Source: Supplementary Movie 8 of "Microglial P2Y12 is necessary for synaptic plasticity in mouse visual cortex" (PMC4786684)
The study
The authors ask whether microglia, the brain's resident immune cells, take part in the plasticity of adolescent mouse visual cortex that follows closure of one eye. They focus on P2Y12, a microglial receptor for ADP known from earlier work to act when processes move towards an injury, and disrupt it with drugs or by gene knockout.

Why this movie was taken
It is part of the description of microglia under basal conditions, without eye closure or laser injury, and is the knockout counterpart of a wild-type control movie (Supplementary Movie 7). Microglia express GFP (green) in a CX3CR1-GFP/+, P2Y12 knockout mouse. Binocular visual cortex was imaged in the living, anaesthetised animal by two-photon microscopy. Single panel, 12 frames, one every 4 min (stated as 48 min in total). For analysis, 40-µm-deep stacks were reduced to 15-µm projections; the movie is probably such a projection, but this is not stated. No clock or scale bar is printed.

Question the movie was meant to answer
How do microglial processes behave over time in the uninjured cortex when P2Y12 is absent: do they extend, retract or stay stable, and how much?

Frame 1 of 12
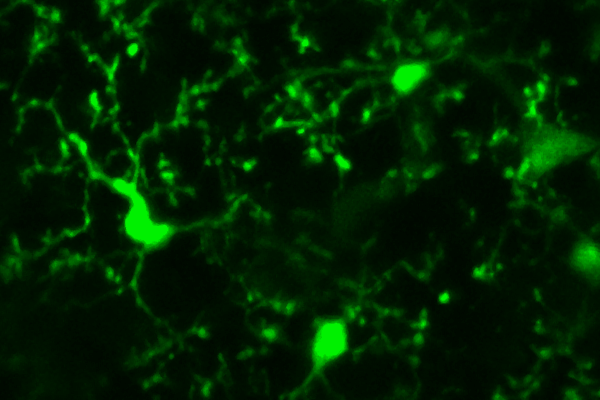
These are microglia in living adolescent visual cortex, each holding a patch of tissue with a small cell body and a branched arbor. GFP, made from one Cx3cr1 allele, fills the cytoplasm, so it reports cell shape rather than receptor activity or calcium. In healthy cortex, earlier work shows that the bodies stay nearly still while actin-driven processes extend and retract over minutes, sampling synapses and extracellular space. P2Y12 senses ADP and steers processes towards injury. With no laser wound here and the receptor missing, the movie asks whether this everyday surveillance needs P2Y12 or runs on other machinery.

At the start, the knockout cells look ramified and resting. Three bright bodies lie well apart, with a fourth at the field edge and a small, blurred body beside the upper cell, probably at another depth. The best-resolved cell sends several thick primary processes from its elongated body, which split into thin, knobbly branches with fine side twigs. No cell looks rounded or amoeboid, so nothing suggests activation. The lack of any convergence on one point says less, because that response itself depends on P2Y12. The isolated bright pieces are probably branches passing through the imaged depth, not cell debris. The larger, dimmer triangular body is of uncertain identity. Losing P2Y12 has therefore not prevented an elaborate arbor from forming; whether its tips move can only be judged from later frames.

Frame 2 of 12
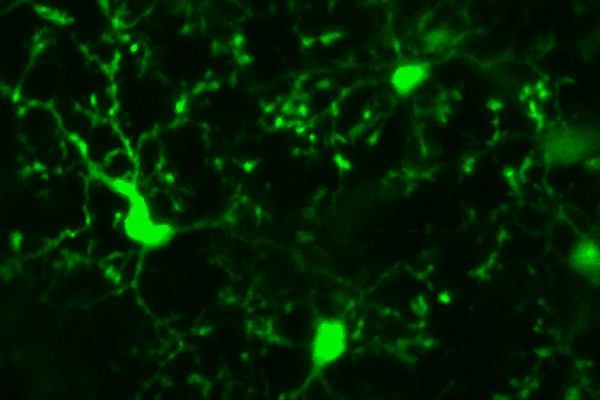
Without P2Y12, the fine processes are already remodelling after 4 minutes, while the cell bodies and thick primary branches of the best-resolved cell hold still. That split is what resting surveillance looks like: a stable trunk, with actin probably assembling and disassembling in the tips. Between the upper and right-hand cells, a barely visible stalk fills in as a beaded twig and carries a swollen end that was absent before. Farther down, a compact tuft has become a longer, branched strand along its formerly faint stalk. Both suggest that cytoplasm spread along existing processes rather than that whole branches grew anew. Elsewhere, some bulbous endings on the best-resolved cell's upper branches have shrunk, so gains and losses occur together with no shared target.

Across the field, losses outweigh gains, and the area of bright fine process falls by about a tenth. The dim triangular body fades and changes outline in the same interval, so a slight depth shift probably accounts for part of that loss. The steady main arbor argues against a large shift. Basal motility therefore appears not to require P2Y12, although one interval cannot give its rate.

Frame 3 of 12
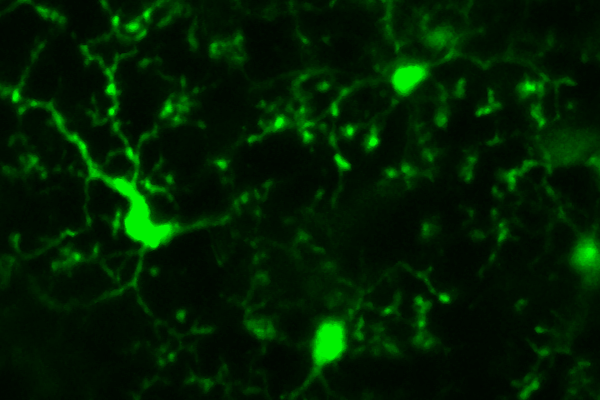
The knockout microglia keep exchanging fine branches around a fixed framework, and gains and losses now fall on different branches of the same cell. In the best-resolved cell, the branch rising toward the upper cell loses its knobbly outer stretch and a thin side arm, while a spray of fine twigs appears around its former swelling. Near the body, a short twig becomes prominent, and the process on the opposite side now carries small beads farther out. This suggests local control of actin within each branch rather than a whole-cell switch to growth or withdrawal.

Above the lower cell, a thin process now joins a previously isolated bright bulb, either by extending to it or because its link came into the imaged depth. The beaded twig noted earlier between the upper and right-hand cells has almost emptied its stalk, leaving a small forked piece at its base, while its swollen end spreads into short arms; the filling was brief, but the twig is not gone. Fine-process signal falls again across the field as the triangular body dims further, so depth drift may mimic some losses. Bodies stay put and nothing converges, consistent with undirected surveillance without P2Y12.

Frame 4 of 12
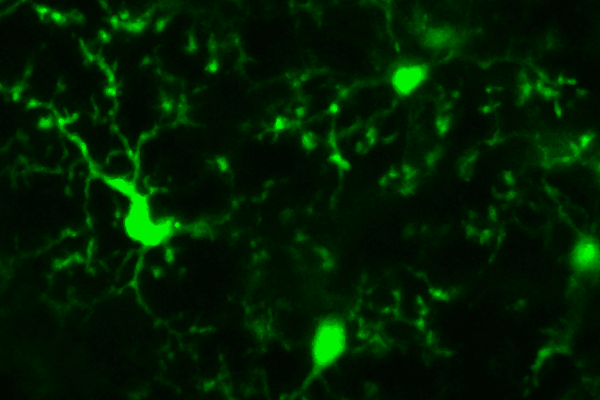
The knockout microglia now change along the larger branches too, still without withdrawing the arbor. In the best-resolved cell, the thick upper branch puts out a short forked arm with a swollen end near its bend, while its link to the bright bead farther out is lost. The neighbouring branch ends in a small web-like fan with fine points where a compact tuft had been, which probably reflects actin spreading the membrane into a thin sheet. On the opposite side of the body, the long process fades and a broad, dim patch appears near its base. That could be retraction with cytoplasm pooling, or the process leaving the imaged depth.

Near the lower cell, the bright bulb stays tethered to the near end of its process, but the arch leading back from there has faded almost to background. The contact therefore holds while the stretch behind it thins or leaves the imaged depth. Since the start, the area of bright fine process has fallen by about a third across the field; the fading triangular body suggests that a change of imaged depth contributes. Bodies hold position and new tips point in different directions, so exploratory turnover continues without P2Y12.

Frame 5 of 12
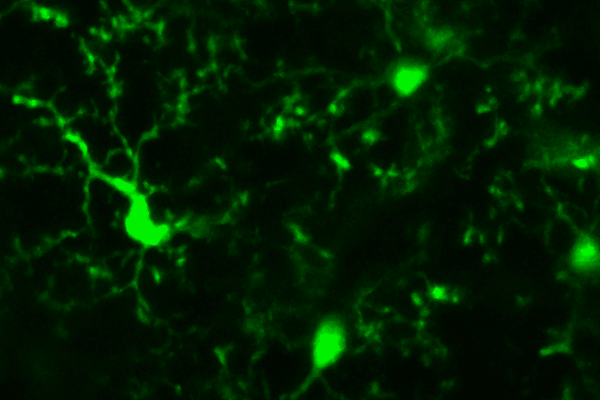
Without P2Y12, the branch endings are switching between shapes within one interval, so each tip seems to cycle between spreading, extending and pulling back. In the best-resolved cell, the web-like fan has become a knobbly strand reaching further out, as if a thin actin-supported sheet had collapsed into narrower protrusions. The neighbouring thick branch now runs unbroken to a bulbous tip, while the forked arm near its bend has shrunk. Below the body, a process that trailed outward now ends closer in at a small swelling, which fits retraction with cytoplasm pooling at the tip.

The process beside the broad dim patch is beaded again farther out, so its earlier fading was not lasting withdrawal. Between the upper and right-hand cells, the small forked piece has thickened into a two-lobed strand with a thin tail. Bodies and main trunks hold, and these gains and losses share no target. Movement through the imaged depth could account for some individual changes.

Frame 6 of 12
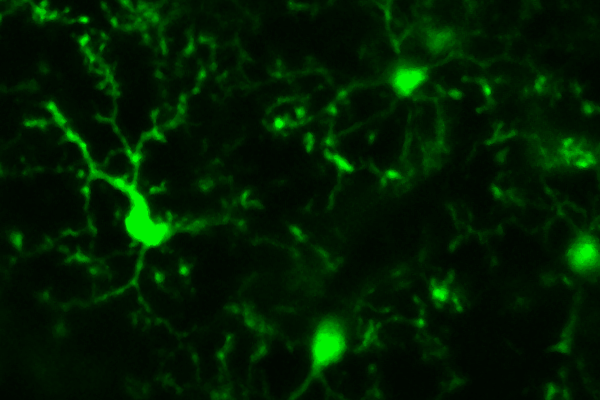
Without P2Y12, the best-resolved microglia withdraws one branch end while building others, so a single cell runs opposite programmes at once. Its thick upper branch loses the bulbous outer stretch and now stops near its former bend, a large loss for one 4-minute step. Meanwhile, the middle branch gains a short side twig, and the right-hand branch forks and joins a beaded chain that had looked separate. Probably each tip sets its own balance of actin assembly and disassembly, with the trunk as a stable base.

Below the body, the swollen ending has given way to a thin, winding tail and the sideways branch is stronger, so the pullback seen last time was probably brief. Near the lower cell, the bright bulb now bears a spray of short points, resembling fresh filopodia. Fine processes also become clearer beneath the upper cell, though a slight depth shift could reveal these. Bodies hold, and no shared target emerges.

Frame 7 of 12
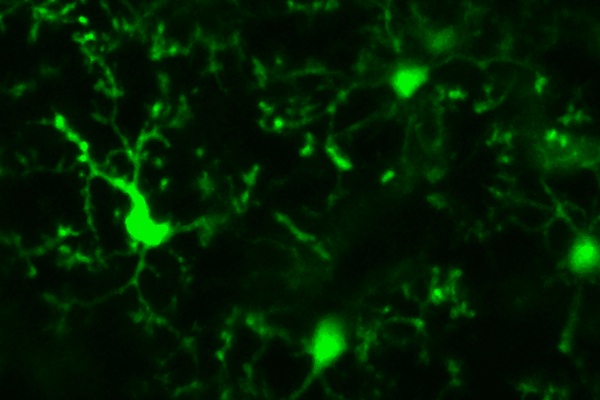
The best-resolved knockout microglia now pulls back two of its branch ends while other tips in the field build outward. Its right-hand branch loses the beaded chain it had joined one interval ago and ends in a short fork with a curved arm, so that connection lasted only about 4 minutes in view. The thick upper branch continues its withdrawal: its outer stretch is gone and the side arm below it thins to a faint thread, leaving a swollen tip and beads along the shaft, probably cytoplasm gathering as the tip's actin is dismantled. Beside the body, the sideways process ends in a broader fan, as if its membrane is spreading.

Near the lower cell, the short points on the bright bulb have become longer, knobbly arms, which supports reading them as fresh protrusions. The trailing process of the right-hand cell instead condenses from a splayed ending to a small bulb. Bodies and trunks hold, and growth still has no common direction, so vigorous turnover persists without P2Y12. The broken chain could partly reflect a depth shift.

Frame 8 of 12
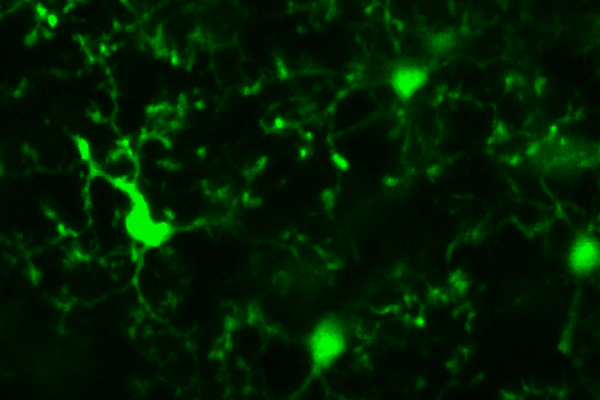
The best-resolved knockout microglia carries its withdrawal further. Beyond the fork, its thick upper branch loses more than a third of its length, and the beads that lined the shaft give way to one stout bulb with a faint wisp at its tip. This supports the earlier guess that cytoplasm pools as a tip is dismantled; the wisp may be a retraction fibre, a thin membrane strand left behind.

Meanwhile, the same cell builds on neighbouring branches: the middle branch's thin looping twig becomes a thicker, bulbous side arm, and a knobbly spray forms beyond the right-hand branch's curved arm, though it is not clearly joined to it. The fan on the sideways process thins, so that spreading was brief.

Elsewhere, the rod-like process in mid-field becomes thin, broken strands, while new fine strands appear near the right-hand cell. A depth shift could explain some of these, but bodies and trunks hold. Large retractions and regrowth thus coexist without P2Y12, still with no shared target.

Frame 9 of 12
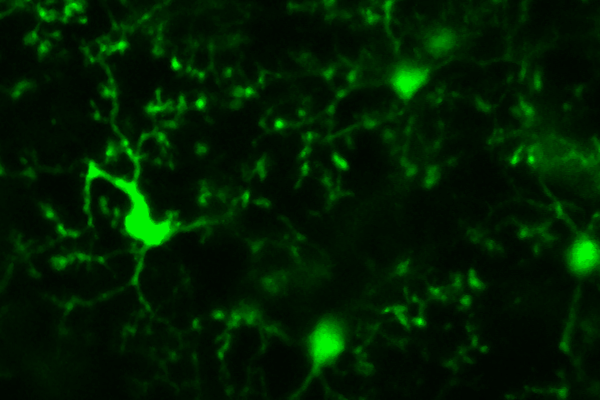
The best-resolved knockout microglia finishes a withdrawal that has run, step by step, since frame 5. The stout bulb on its thick upper branch is gone, and that arm now ends as a small peak at the fork, having lost nearly nine-tenths of its earlier reach in about 16 minutes, while the sister process descending from the same fork persists. A slow change of depth or tilt does run through the field, since the lower cell's body shrinks and the right-hand cell's body brightens steadily. It probably does not explain this withdrawal, because this cell's own body and trunk stay steady and the bulb shortened along its shaft rather than fading in place. The bulb's cytoplasm probably drained back into the trunk, with the branch point, perhaps held by microtubules, marking where dismantling stopped.

Nearby tips take other courses. The middle branch's side arm is reduced to a bulb on a thin, faint link. The right-hand branch's smooth curved arm breaks up into fine, beaded twigs, and a small tuft stands directly on the cell body. Sustained retraction and brief tip turnover thus coexist without P2Y12, while bodies hold and no shared target appears.

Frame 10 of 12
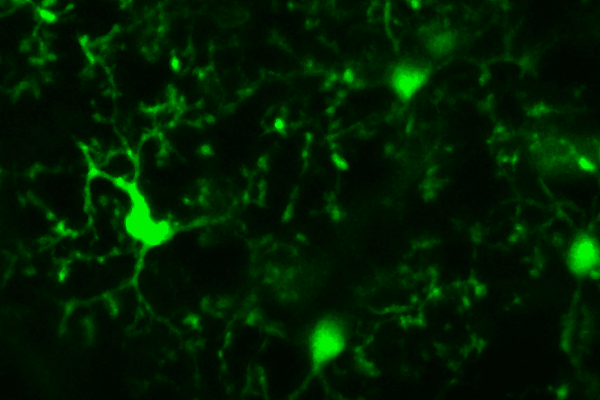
The best-resolved knockout microglia reverses its longest withdrawal: a slender new arm with a small tip rises from the fork where the thick upper branch had shrunk to a peak. The stump noted last time was therefore a pause rather than an end point, and the fork probably kept the membrane and actin-building machinery needed to restart growth within 4 minutes. The new arm regains only about a third of the branch's earlier reach.

The middle branch's side arm evens out from a bulb on a faint link into a thin, continuous arc curving to this fork. It follows the course of the looping twig present since the start, so this is an old twig refilling rather than a new one. The same branch's shaft thins, and its knobbly crown becomes a stouter, straighter end. The right-hand branch now joins the knobbly spray beyond it through fine stalks, forming a small bushy tree. The tuft on the cell body has shrunk, so that outgrowth was brief.

A depth shift could restore some links, but the steady trunk and the opposite changes on neighbouring branches favour real remodelling. Retraction and regrowth from one site thus both proceed without P2Y12.

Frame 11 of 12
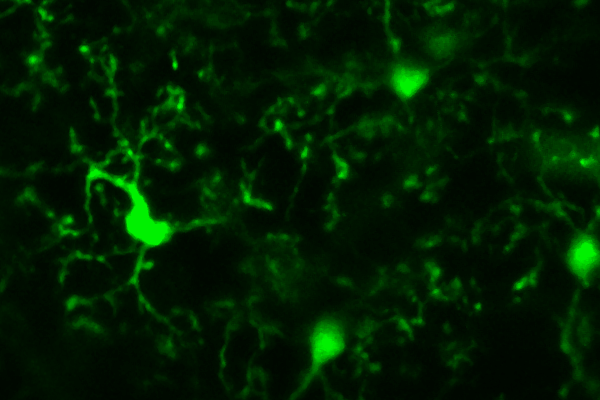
The best-resolved knockout microglia thins the base of its newest outgrowth. The slender arm that rose from the fork one interval ago now shows as a short strand beyond the stump with only a weak trace between them, so either the regrowth was brief or its base has narrowed close to the limit of detection. The middle branch's side arm goes the other way: the arc that has curved to this fork since the start thickens where it meets the fork, making the loop more obvious. This could be lasting contact between two of the cell's own branches, or processes crossing at different depths in a projection.

The middle branch's shaft thickens and ends in a small fork, while the right-hand branch's bushy tree folds into a hooked tip and loses a side arm. A small bud appears on the process below the body. In mid-field, a beaded chain gives way to a stout, angled process, and the isolated bright bulb gains a short arm.

Trial outgrowths are thus kept or dropped branch by branch without P2Y12, while bodies and trunks hold and still nothing converges.

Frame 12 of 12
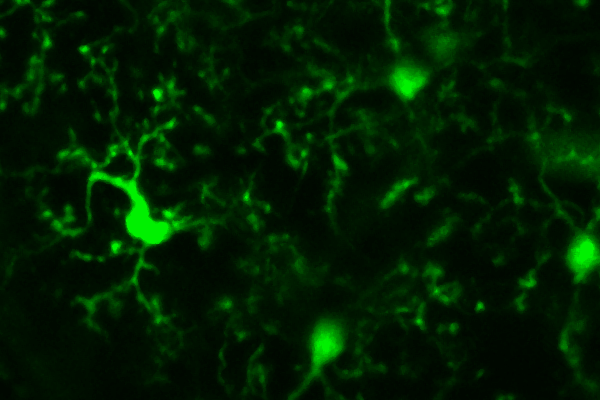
The best-resolved knockout microglia rebuilds at its fork again: a knobbly arm with a swollen end now runs outward from the stump, and the strand that looked detached stands on it as a side spur. Cytoplasm has probably refilled the thin link, although the arm now points in a new direction, so some fresh outgrowth is likely too. The middle branch's side arm still reaches the fork and has thickened further. This arc has kept its course throughout while most twigs came and went, although overlapping depths remain possible.

The right-hand branch drops its hooked crown for a short, straight arm, while the bud below the body lengthens into a side twig and a small tuft appears beside the body. In mid-field, the stout angled process becomes a spray of thin twigs, and a new stout rod appears nearer the right-hand cell. The upper cell's arching process also becomes clearer, perhaps through a depth shift.

Across the movie, bodies and most trunks hold while tips turn over without a shared target. Basal surveillance therefore continues without P2Y12, and the wild-type movie shows fine processes changing by a similar share per interval, although one field of each cannot settle whether the rate is normal.

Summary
Resting microglia sample their surroundings with a stable trunk and restless tips. In brain slices this surveillance needs actin polymerisation (PMC12993954). Cytoplasmic GFP reports cell shape here. Over frames 1–12 (0–44 min at the stated interval), the P2Y12-knockout cells stayed ramified, and their bodies and most main trunks held position. Tip remodelling was visible by 4 min, and twigs, bulbs and small fans came and went, often within one or two intervals. During the first 12 min, bright fine-process area fell by about a third and then changed little. A shift in imaged depth probably explains part of this, because the dim triangular body faded at the same time.

The best-resolved cell showed the largest change. Its thick upper branch reached outward at 16 min, then shortened stepwise from 20 to 32 min, losing nearly nine-tenths of its reach and ending as a peak at its fork. Cytoplasm probably gathered in the beads and bulb seen at 24–28 min before draining back. A slender arm appeared there at 36 min, was barely linked at 40 min, and a knobbly arm pointing in a new direction stood there at 44 min. Neighbouring branches grew meanwhile, so control is probably local. Processes never converged on a shared target. That is weak evidence against injury, because convergence itself needs P2Y12: processes gather at a laser lesion in the study's control movie but not in its knockout movie.

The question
Without P2Y12, processes extend, retract and stay stable, often within one cell. Frames 5–9 show sustained retraction of a major branch, frames 10–12 show renewed outgrowth, and comparing frames 1, 4, 7, 9 and 12 shows nearly fixed bodies beside a rearranged fine arbor. P2Y12 is therefore not required for basal motility in this field.

"How much" can be answered in relative terms only. Per 4-min interval, about 38–49% of fine-process area is gained and 40–53% lost, depending on the brightness cut. The wild-type movie gives 38–54% gained and 39–54% lost. The ratio of changed to stable area averages about 1.7 in both at the middle cut. Unlike the wild type, the knockout field loses more than it gains early on. These values include noise and depth shifts, and the slow drift or tilt here makes the lower body shrink and the right-hand body brighten. Without a scale bar, speeds in micrometres cannot be given, and one field of each genotype cannot prove equality. The result agrees with other work in which motility and surveillance did not differ significantly between P2Y12-knockout and control microglia (PMC7769883), and blocking P2Y12 in slices spared surveillance while stopping attraction to ATP (PMC5783715).

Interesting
First, the long retraction stopped at a branch point, its sister process persisted, and outgrowth resumed there. Forks may act as checkpoints that retain microtubules or growth machinery. I am fairly confident of the sequence, but not of the mechanism; in slices, depolymerising microtubules did not alter surveillance over the period tested (PMC12993954). Faster full-depth imaging with actin and microtubule reporters would test it.

Second, a curved twig from the middle branch reaches toward this fork in every frame, swelling at 28–32 min and thickening at 40–44 min. A fine twig that keeps its course for 44 min is unusual here. This could be lasting self-contact, suggesting that branches of one cell do not always repel each other, or simply overlap in a projection. Confidence is high that the arc persists, low that it is contact; unprojected stacks or super-resolution imaging could decide.

Third, the large dim body near the right-hand cell looks triangular in frame 1, fades sharply by frame 3 and then remains as a diffuse band crossed by bright processes. It could be a perivascular macrophage, some of which express CX3CR1 and CD206 (PMC9712536), or a microglia out of focus. Confidence is very low; vessel dye and CD206 staining would help.

